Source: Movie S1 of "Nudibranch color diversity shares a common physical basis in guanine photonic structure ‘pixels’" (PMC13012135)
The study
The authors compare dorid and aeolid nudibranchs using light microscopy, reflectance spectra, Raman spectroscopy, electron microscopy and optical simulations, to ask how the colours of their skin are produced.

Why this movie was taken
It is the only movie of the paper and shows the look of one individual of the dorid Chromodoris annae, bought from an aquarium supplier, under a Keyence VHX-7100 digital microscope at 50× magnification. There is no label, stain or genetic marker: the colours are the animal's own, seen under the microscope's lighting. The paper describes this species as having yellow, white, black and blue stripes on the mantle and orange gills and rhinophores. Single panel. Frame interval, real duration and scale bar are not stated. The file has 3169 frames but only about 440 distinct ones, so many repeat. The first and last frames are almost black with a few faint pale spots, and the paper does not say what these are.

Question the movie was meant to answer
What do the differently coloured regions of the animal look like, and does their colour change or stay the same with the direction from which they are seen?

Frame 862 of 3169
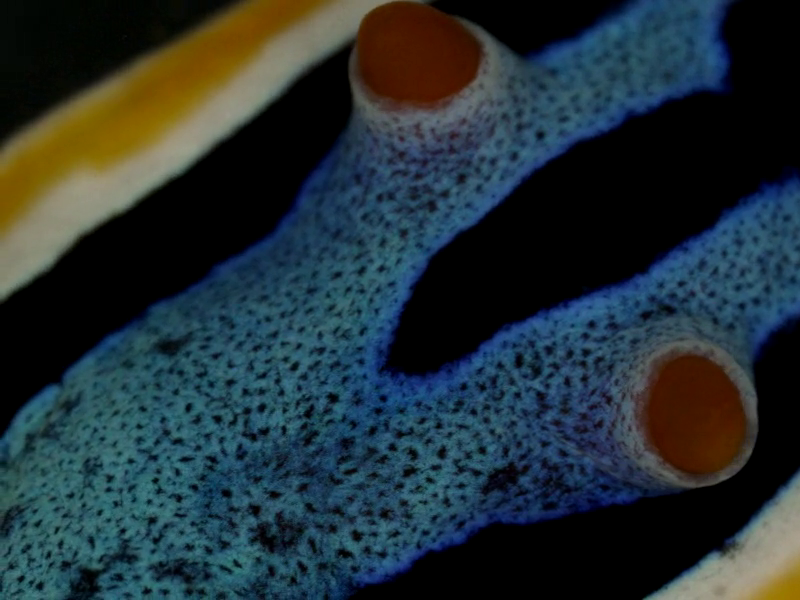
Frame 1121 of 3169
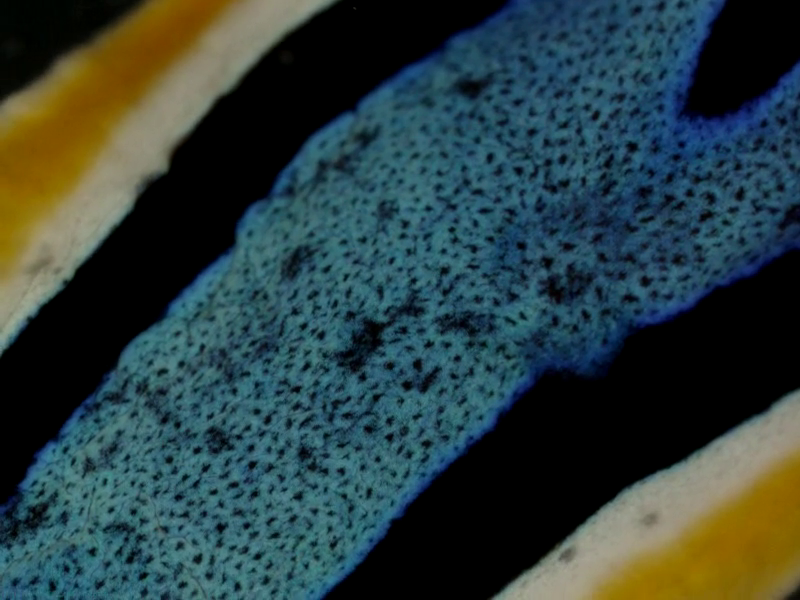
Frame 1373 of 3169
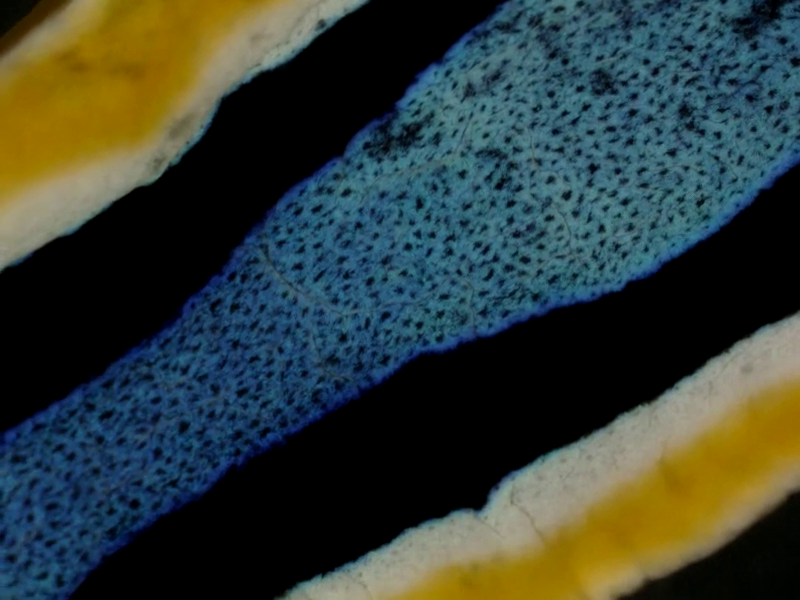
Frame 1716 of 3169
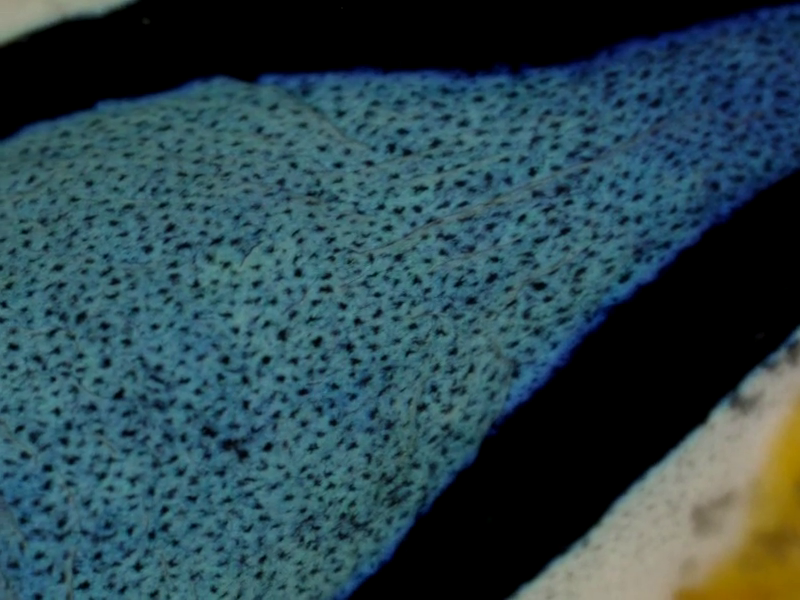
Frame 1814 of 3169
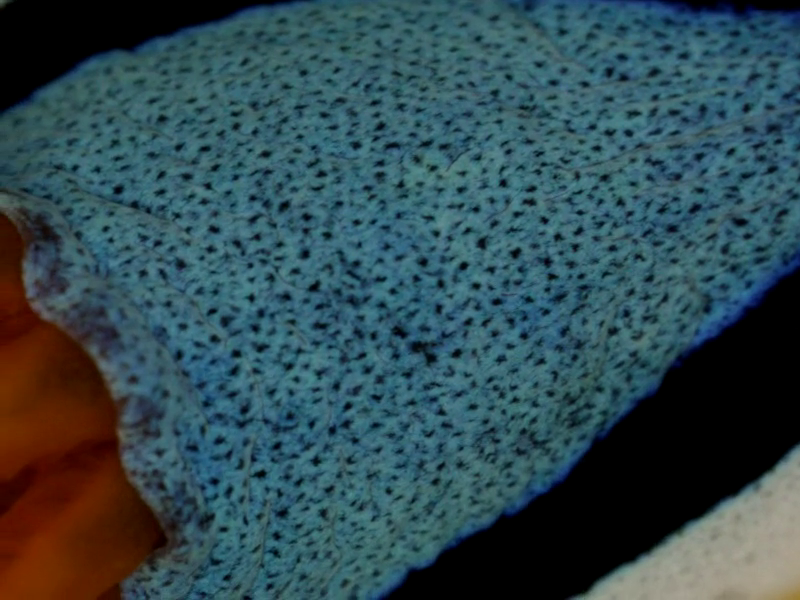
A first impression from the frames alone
Black flecks may be gaps in a pale reflecting layer over continuous dark tissue, not separate spots on top. On the left side of the back the teal ends in rounded lobes that seem to lie over the black stripe (984-1121), while at a lobe on the right it breaks up raggedly into black. Toward the white band, flecks become smaller, greyer and softer instead of just rarer (596, 2236-2325). This looks like dark material being buried by a thicker scattering layer, though defocus contributes to the softness. Inference: a dark sheet covered by a reflector layer of varying completeness could give black, deep blue, teal and perhaps white by one rule. Dark pigment cells lying beside or above the reflectors remain an equally simple alternative.

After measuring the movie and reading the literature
Black flecks probably not holes over black sheet
The small black flecks on this blue sea slug fade out towards its white band, but most lack the deep-blue edge that the black stripes have, so they are more likely separate dark pigment spots than holes in a pale layer, although their depth was never imaged.

The blue back of Chromodoris annae is peppered with black flecks and bordered by black stripes. The reader suggested that both are one dark sheet seen through gaps in a pale reflecting layer, and buried more deeply towards the white band. The deciding test, depth through a fleck, is missing from the movie and from the paper, so the layering remains inferred.

Part of the observation is seen. In frame 595 the strongest flecks fall from 0.81 to 0.11 in contrast and about eightfold in integrated darkness from teal to white; the latter is roughly insensitive to blur. Measured radius stays flat and flecks become rarer, contrary to the reader. One frame has a contaminated bin and the gill frames are partly non-monotonic. Near the gill, crisp flecks lie in cream-white skin beside soft grey spots. The lobed border looks like a fold over the stripe; one ragged spot stays dim blue for many pixels.

If flecks were small windows built like stripe edges, they should pass through the same deep blue. In five frames, 784 of 939 fleck sightings have blue/green below 2.0, against 40 of 495 stripe-edge tiles. Sightings overlap between frames. Because flecks follow their surround (r = 0.76), I matched for it: flecks 1.49, 1.66, 1.87 and 2.13, edges 2.48, 3.07, 3.18 and 3.23. Blurring a smooth stripe rim does not remove it. In white skin flecks are neutral, not blue-veiled.

Several measurements go the other way. Flecks are 1.3-1.5 times bluer than their surround, where plain black would give 1.0, and 895 of 939 exceed 1.3. In bluer skin, frame 1375, 92 of 210 reach 2.0. The lobed border's own profile overlaps the flecks. Sharp-edged gaps or partly covered cells are therefore not excluded.

The paper's Fig. 1D shows a granular brown-black stripe and separate brown grains in blue and white skin. In C. willani pigment spots focus above the coloured grains. White skin has different grain spectra, not simply more reflector. Against this, the authors place the imaged photonic structure above any pigments in the body, and Fig. 2D has grain-free dark patches.

For this one animal, separate pigment cells beside or among reflectors are most likely (65%), resembling speckled blue ribbontail stingray skin. Gaps over a dark sheet keep about 18%. Whether dark tissue underlies the teal is open, because black is clipped.

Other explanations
A. Gaps in a reflector over a continuous dark sheet. For: residual blue in 895 of 939 fleck sightings; one ragged border spot dims while staying blue (n=1); Fig. 2D; the authors place the imaged photonic structure above any pigments in the body. Against: colour differs from the stripe edge after matching for surround; brown grains also in white skin. A sharp-edged gap without a tapering rim is NOT excluded. About 18%. A dark layer under teal without the flecks being its windows is a separate question the movie cannot address.
B. Dark cells just below, or partly covered by, reflector, without a continuous sheet. For: the same blue residue. Not separable here from the best explanation by colour; about 15%.
C. Fading is only defocus. Against: integrated deficit falls about eightfold. About 2% as sole cause; focus does add softness.
D. One rule of reflector amount giving black, deep blue, teal and white. Against: the paper gives blue-skin grains at 420-515 nm and white-skin grains at 395-645 nm, so white differs in grain spectrum. Not counted in the probabilities above.
Contributing, untested: a diffuse white layer veils flecks in the white band. The paper describes such a layer in C. willani, not in C. annae.

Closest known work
PMC11266302 (opened, passages) is the nearest: ribbontail stingray blue skin shows small blue splotches among black dendritic melanophores, with guanine reflector cells wrapping the melanophores; non-blue skin has sparser, rounder black cells. Same speckled look; differs in being a fish, with sections that show the layering.
PMC13012135 (source, opened): same species; pigment grains visible in figures, depth of flecks not given.
PMC9630599 (opened, passages): coral trout blue spots have reflectors above melanophores; black spots form when melanosomes spread to encircle reflectors, so black need not mean a gap.
PMC4351589 (abstract only): blue-rayed limpet, absorbing particles under a blue multilayer.
PMC3899072 (abstract only): guppy black and blue ornaments from several pigment cell types.
PMC13143038 (linked commentary): not available.
Left as new: only the measurement that flecks and stripe edges differ in colour in one C. annae. The arrangement proposed is a known kind.

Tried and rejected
Half-depth area as fleck size: noisy, not used. Per-channel contrast in teal as a depth test: rejected because teal has little red and black is clipped; replaced by blue/green at equal green level. Unmatched comparison of flecks with stripe edges: flawed because flecks follow the colour of their surround (r = 0.76); repeated with matching, the difference stays. Blur hiding a rim: rejected for the smooth-border profile, not for the lobed-border profile. Depth by parallax or focus: not attempted; focus and position are uncontrolled. Repeated frames: none identical among kept neighbours.

